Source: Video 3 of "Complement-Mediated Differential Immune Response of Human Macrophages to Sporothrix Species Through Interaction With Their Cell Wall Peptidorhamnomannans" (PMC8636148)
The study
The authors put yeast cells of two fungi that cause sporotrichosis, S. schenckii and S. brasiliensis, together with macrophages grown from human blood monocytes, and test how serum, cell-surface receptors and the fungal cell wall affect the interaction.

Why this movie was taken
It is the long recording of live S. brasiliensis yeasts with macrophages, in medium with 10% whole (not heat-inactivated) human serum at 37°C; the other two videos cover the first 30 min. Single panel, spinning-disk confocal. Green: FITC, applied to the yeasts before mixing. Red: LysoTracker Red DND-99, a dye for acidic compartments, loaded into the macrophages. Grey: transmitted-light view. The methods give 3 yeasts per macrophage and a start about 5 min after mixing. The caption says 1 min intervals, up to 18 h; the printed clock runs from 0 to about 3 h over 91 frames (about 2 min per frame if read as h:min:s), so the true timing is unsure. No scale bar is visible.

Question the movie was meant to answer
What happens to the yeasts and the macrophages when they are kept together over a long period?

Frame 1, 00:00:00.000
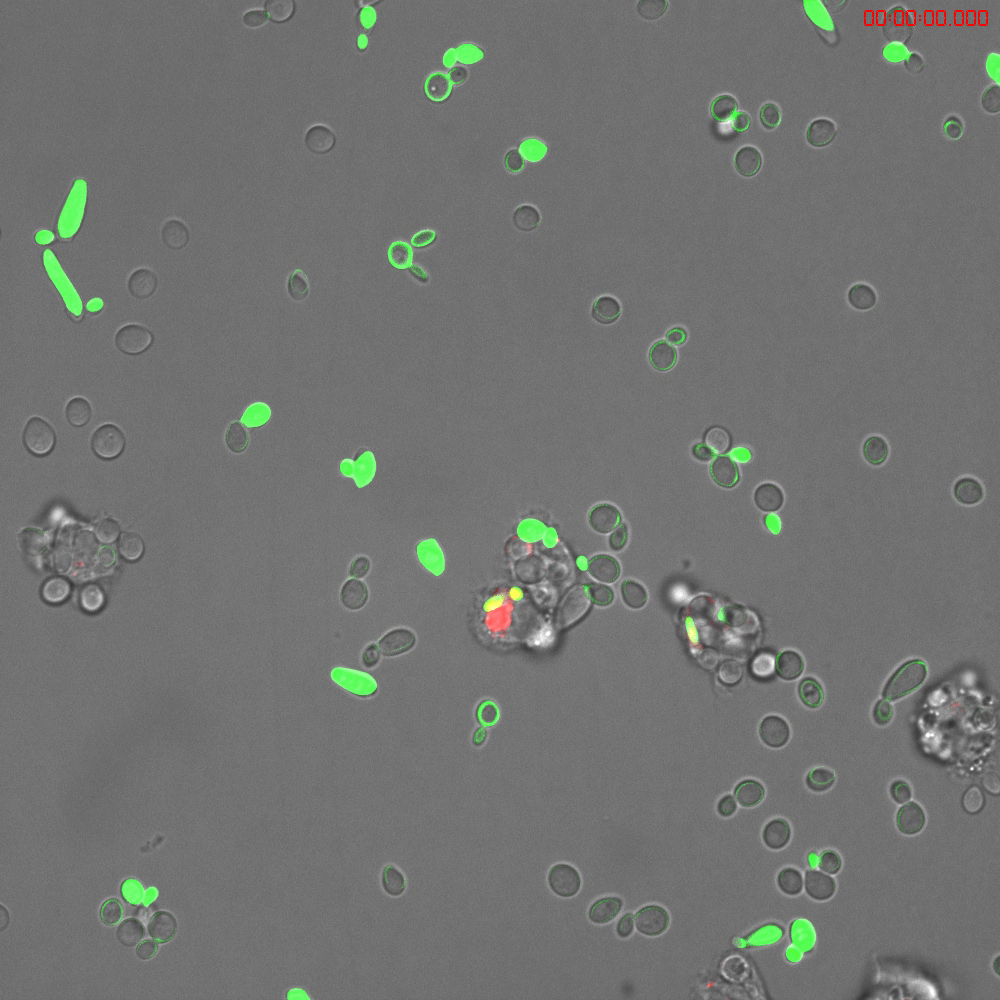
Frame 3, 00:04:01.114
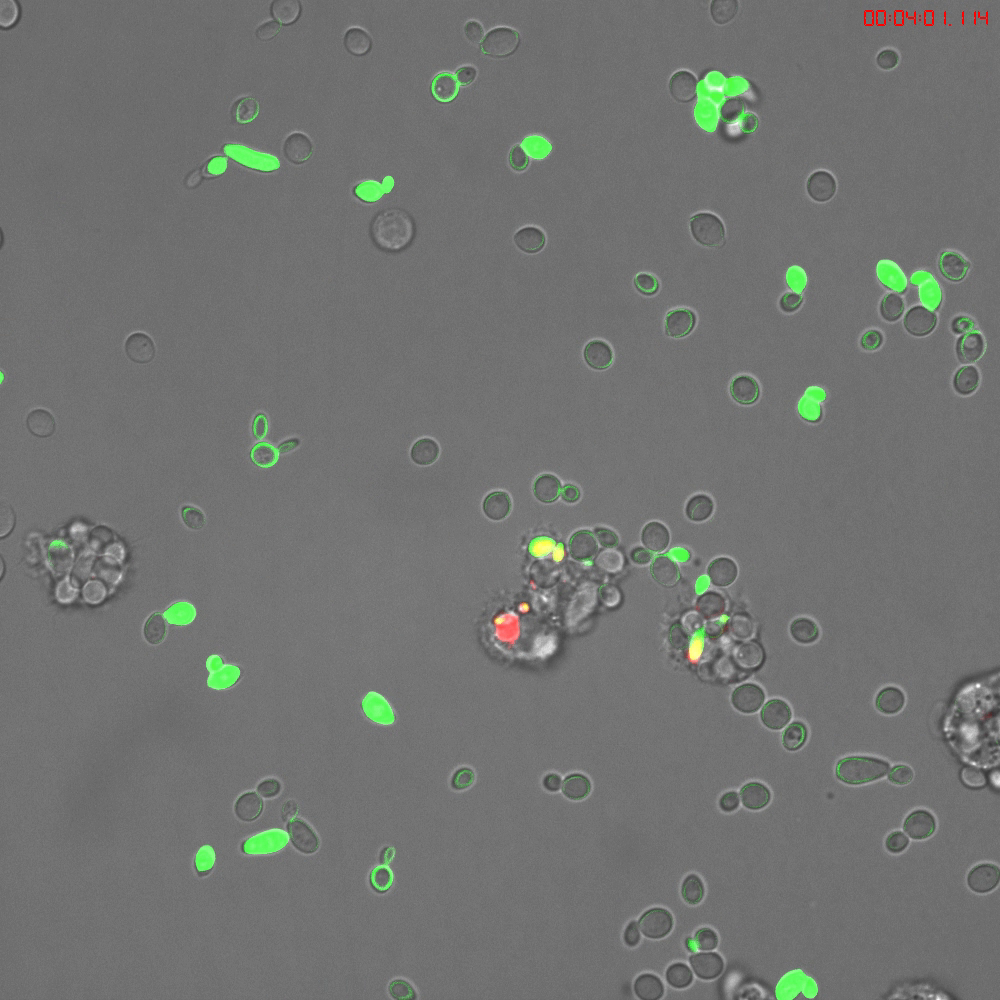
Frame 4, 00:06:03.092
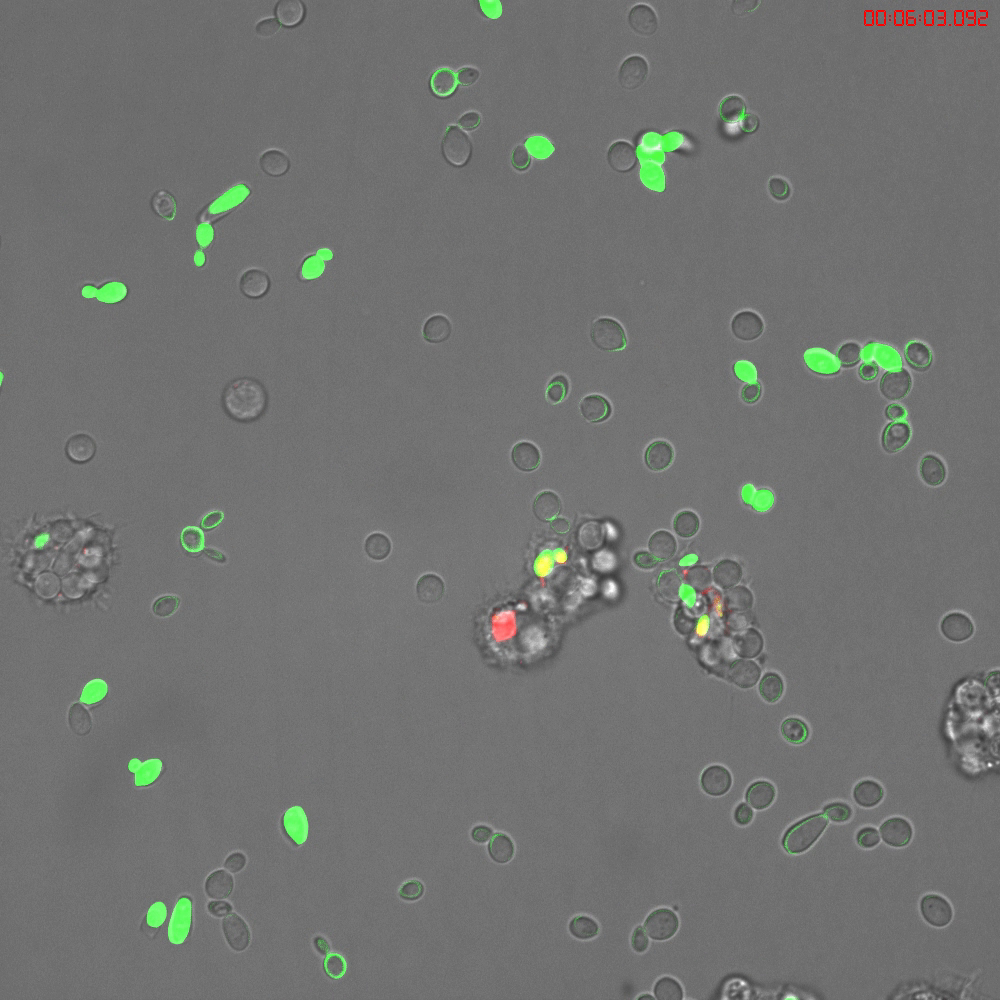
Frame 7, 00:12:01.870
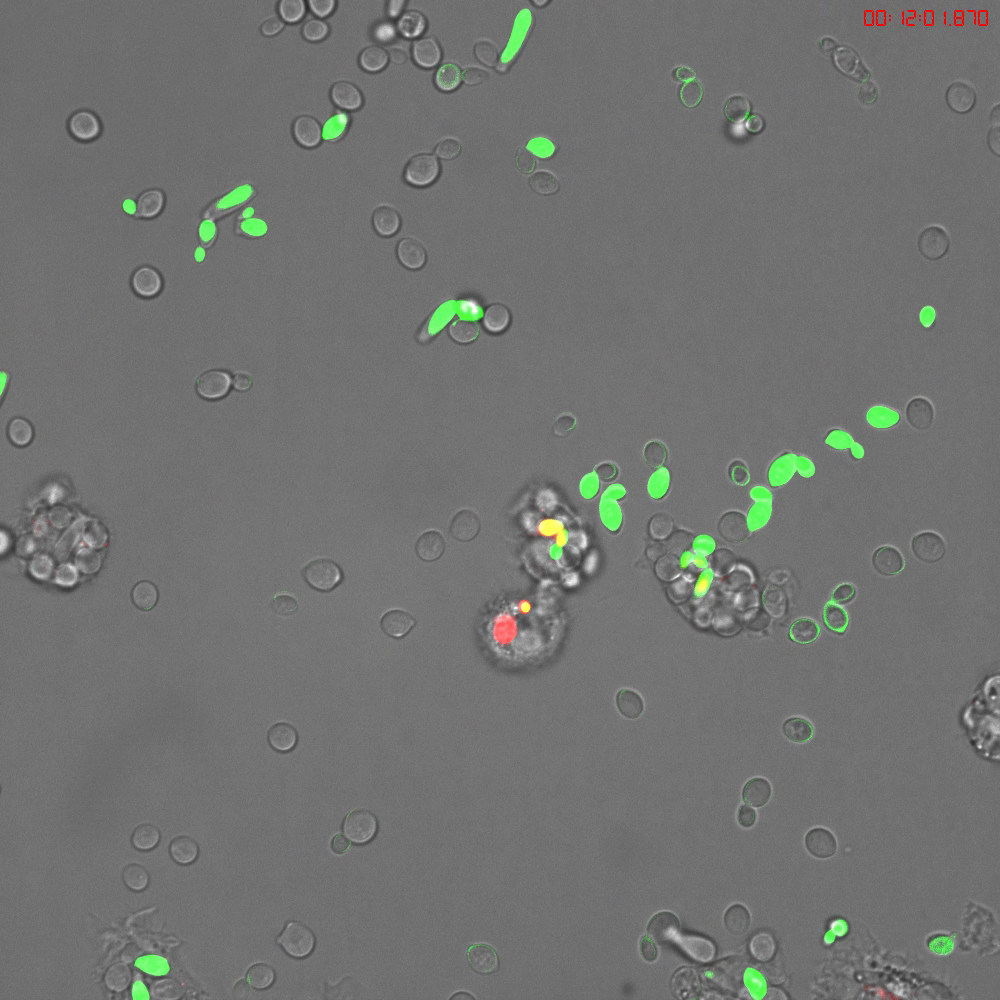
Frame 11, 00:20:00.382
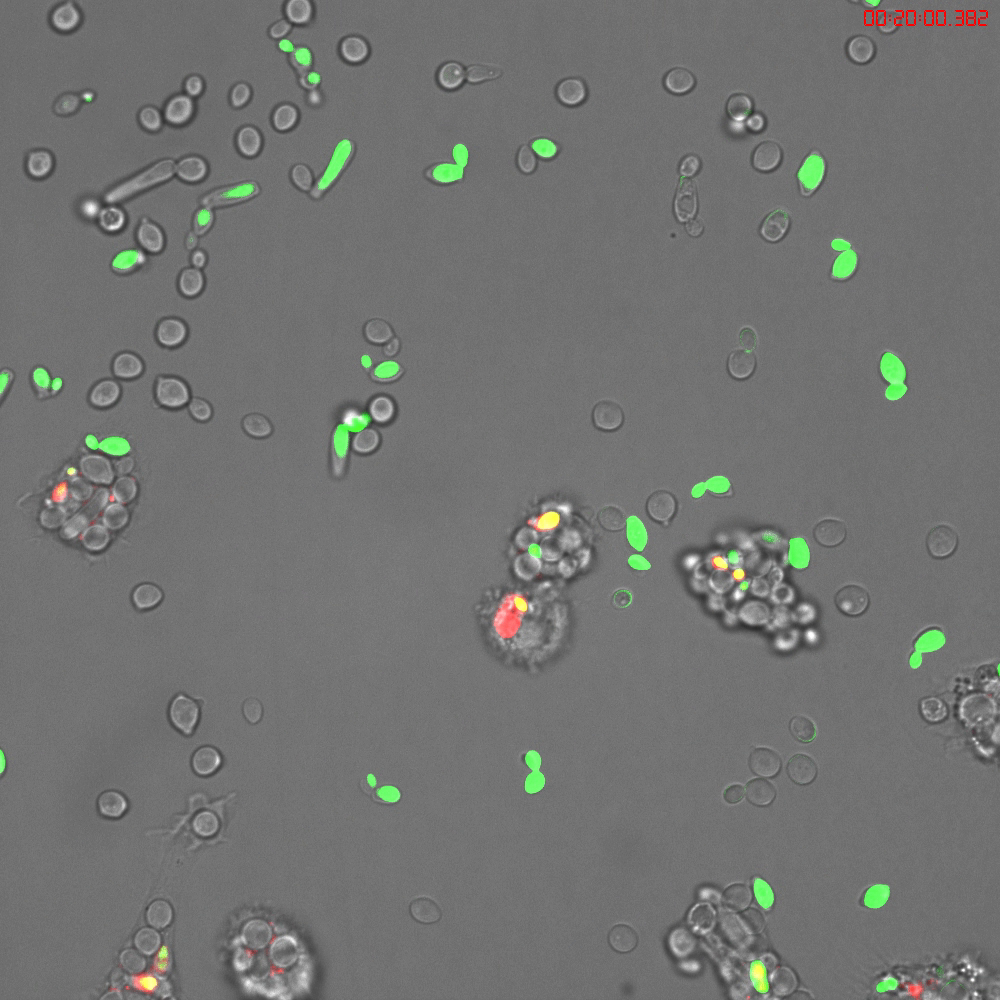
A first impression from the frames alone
LysoTracker marks mainly FITC-filled, probably dead yeasts, while neighbouring unfilled yeasts in the same cell stay unmarked. Seen: most strong LysoTracker bodies overlap FITC-filled yeasts and fill the whole body, while many wall-labelled or transmitted-light-only yeasts beside them show none. Exceptions exist, such as the FITC-free compartment in the central macrophage. Inference: live yeasts block phagosome acidification, or dead yeast contents trap the dye so that LysoTracker overstates killing. Unfilled yeasts may also sit on the surface rather than inside.

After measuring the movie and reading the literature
Acid dye mostly marks leaky-looking yeasts
In one movie of macrophages eating a fungus, about two thirds of the bodies marked by an acid-sensing dye overlapped yeasts already filled with green label, which look leaky and perhaps dead, while none of 28 unfilled yeasts measured beside them was marked inside; a second movie of the same fungus did not keep this rule.

What cannot be tested comes first: there is no viability dye, no outside-only stain, no z-stack and no ratiometric pH. Patterns below are seen; causes are inferred.

The yeasts are of two kinds before uptake: some filled with green, others labelled on the wall or hardly at all. In the main movie 309 of 456 red body-frames up to frame 60 overlapped green. One frame from each of five regions gave 28 unfilled yeasts, all with core red of 3 or less. Green leakage into red is excluded, since filled yeasts outside clusters were red in 0 of 218 object-frames in frames 31-60. The first reader was therefore largely right, but not for all macrophages: 99 of 456 red bodies had no green, under half of the red area overlapped green, only 322 of 820 in-cluster filled bodies were red, and a few green-free bodies were red inside.

Filled yeasts may have been dead. Two tracked outside macrophages did not grow while neighbours put out tubes. That supports leakiness but is a small sample.

Why filled yeasts redden is less certain. A leaky yeast in an acid phagosome would offer a large acid volume; an intact yeast only a thin shell. For this, one filled yeast reddened after entry here and one in Video 2, and red was lost while green remained in 4 of 4 regions, though focus changes are not excluded. In one Video 2 macrophage, four unfilled yeasts had red on 57-100% of the rim with mostly dark cores, so acid compartments can surround intact-looking yeasts. 

Against it, 19 of 28 unfilled yeasts in the main movie showed no red rim, and about six of the nine rims touched a red filled body. Delayed acidification by live yeasts, or yeasts lying on the surface, could explain those. Also, two of the four Video 2 yeasts appeared red inside by frame 60 without green. I therefore give permeability plus an acid phagosome 0.6, with delayed acidification a possible contributor at 0.5. Video 1 could not test the pattern, and Video 2 repeats it only in part.

The passages read in the source paper, and Figures 1-3, do not address this. The principle is known in Candida: LysoTracker penetrates killed cells and live cells delay it, and its entry has served as a death marker. What remains is a Sporothrix example within a nominally live inoculum, useful as a caution when scoring such movies.

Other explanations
Live S. brasiliensis delays or blocks acidification: about 0.5 as a contributor, 0.2 as the main cause. For: 19/28 unfilled yeasts without rim in the main movie; live Candida does this. Against: red shells around 4 unfilled yeasts in one Video 2 macrophage. Untested: pH.
Unfilled yeasts lie on the surface: about 0.4 for some. For: piled clusters, single slice, no outside-only stain. Against: enclosed yeasts in Video 2.
Dye binds dead contents irrespective of pH: about 0.1. Against: free filled yeasts are not red; red is lost in 4/4 regions. Weakness: the methods do not say clearly whether dye stayed in the medium during co-culture, so free yeasts may have met little of it.
Green bleeding into red: about 0.01; 0/218 free filled bodies red in frames 31-60.
Acid-quenched FITC hides wall labelling: about 0.3 as a contributor. For: weak-green pixels rise as red falls, lower-left fixed box 328-336 to 404-568, right 228 to 740, far right 201 to 673. Against: cell shape and focus changed too; the central region rose little (372 to 364, range 236-489).
Macrophage killing makes yeasts leaky and red: about 0.1 for filled yeasts, which were filled beforehand; plausible for the late red Video 2 yeasts.

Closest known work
PMC4324242 (opened), nearest: C. albicans, same 3:1 ratio and 1 µM LysoTracker. Phagosomes with killed cells gain dye faster and it 'penetrated the fungal particle'; live cells delay it. What is left: Sporothrix, and a leaky fraction inside a nominally live inoculum rather than deliberately killed cells.
PMC11482207 (opened): dye entry coincides with growth arrest and GFP loss in C. albicans and is used as a proxy for death; there the change happens inside the phagosome.
PMC4006850 (opened): viable C. glabrata in poorly acidified, heat-killed in acidified phagosomes of human macrophages; supports the acidification rival.
PMC9589029 (opened): similar method with live and heat-killed fungi; only a methods passage seen.
PMC6134096 (abstract in a check, not opened): hyphal growth damages phagosomes and neutralises them; relevant to red loss.
No Sporothrix LysoTracker study came up.

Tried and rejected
Bleed-through: rejected. General acidification block: rejected as a universal rule by four shelled yeasts in one Video 2 macrophage, but kept as a contributor. Pixel overlap compared across movies (main 84315/213898, Video 1 59/118859, Video 2 11329/381816) does not support a rule beyond the main movie. An apparent germ tube on a filled yeast belongs to a wall-labelled neighbour it stuck to. A third growth track, 'bud', jumped to another yeast and is not counted. Automatic circles often fell off yeasts or on filled bodies, so the 28 were selected by eye, not blind. The first tracking script failed. Earlier weak-green counts used a changing box and were repeated in a fixed box.

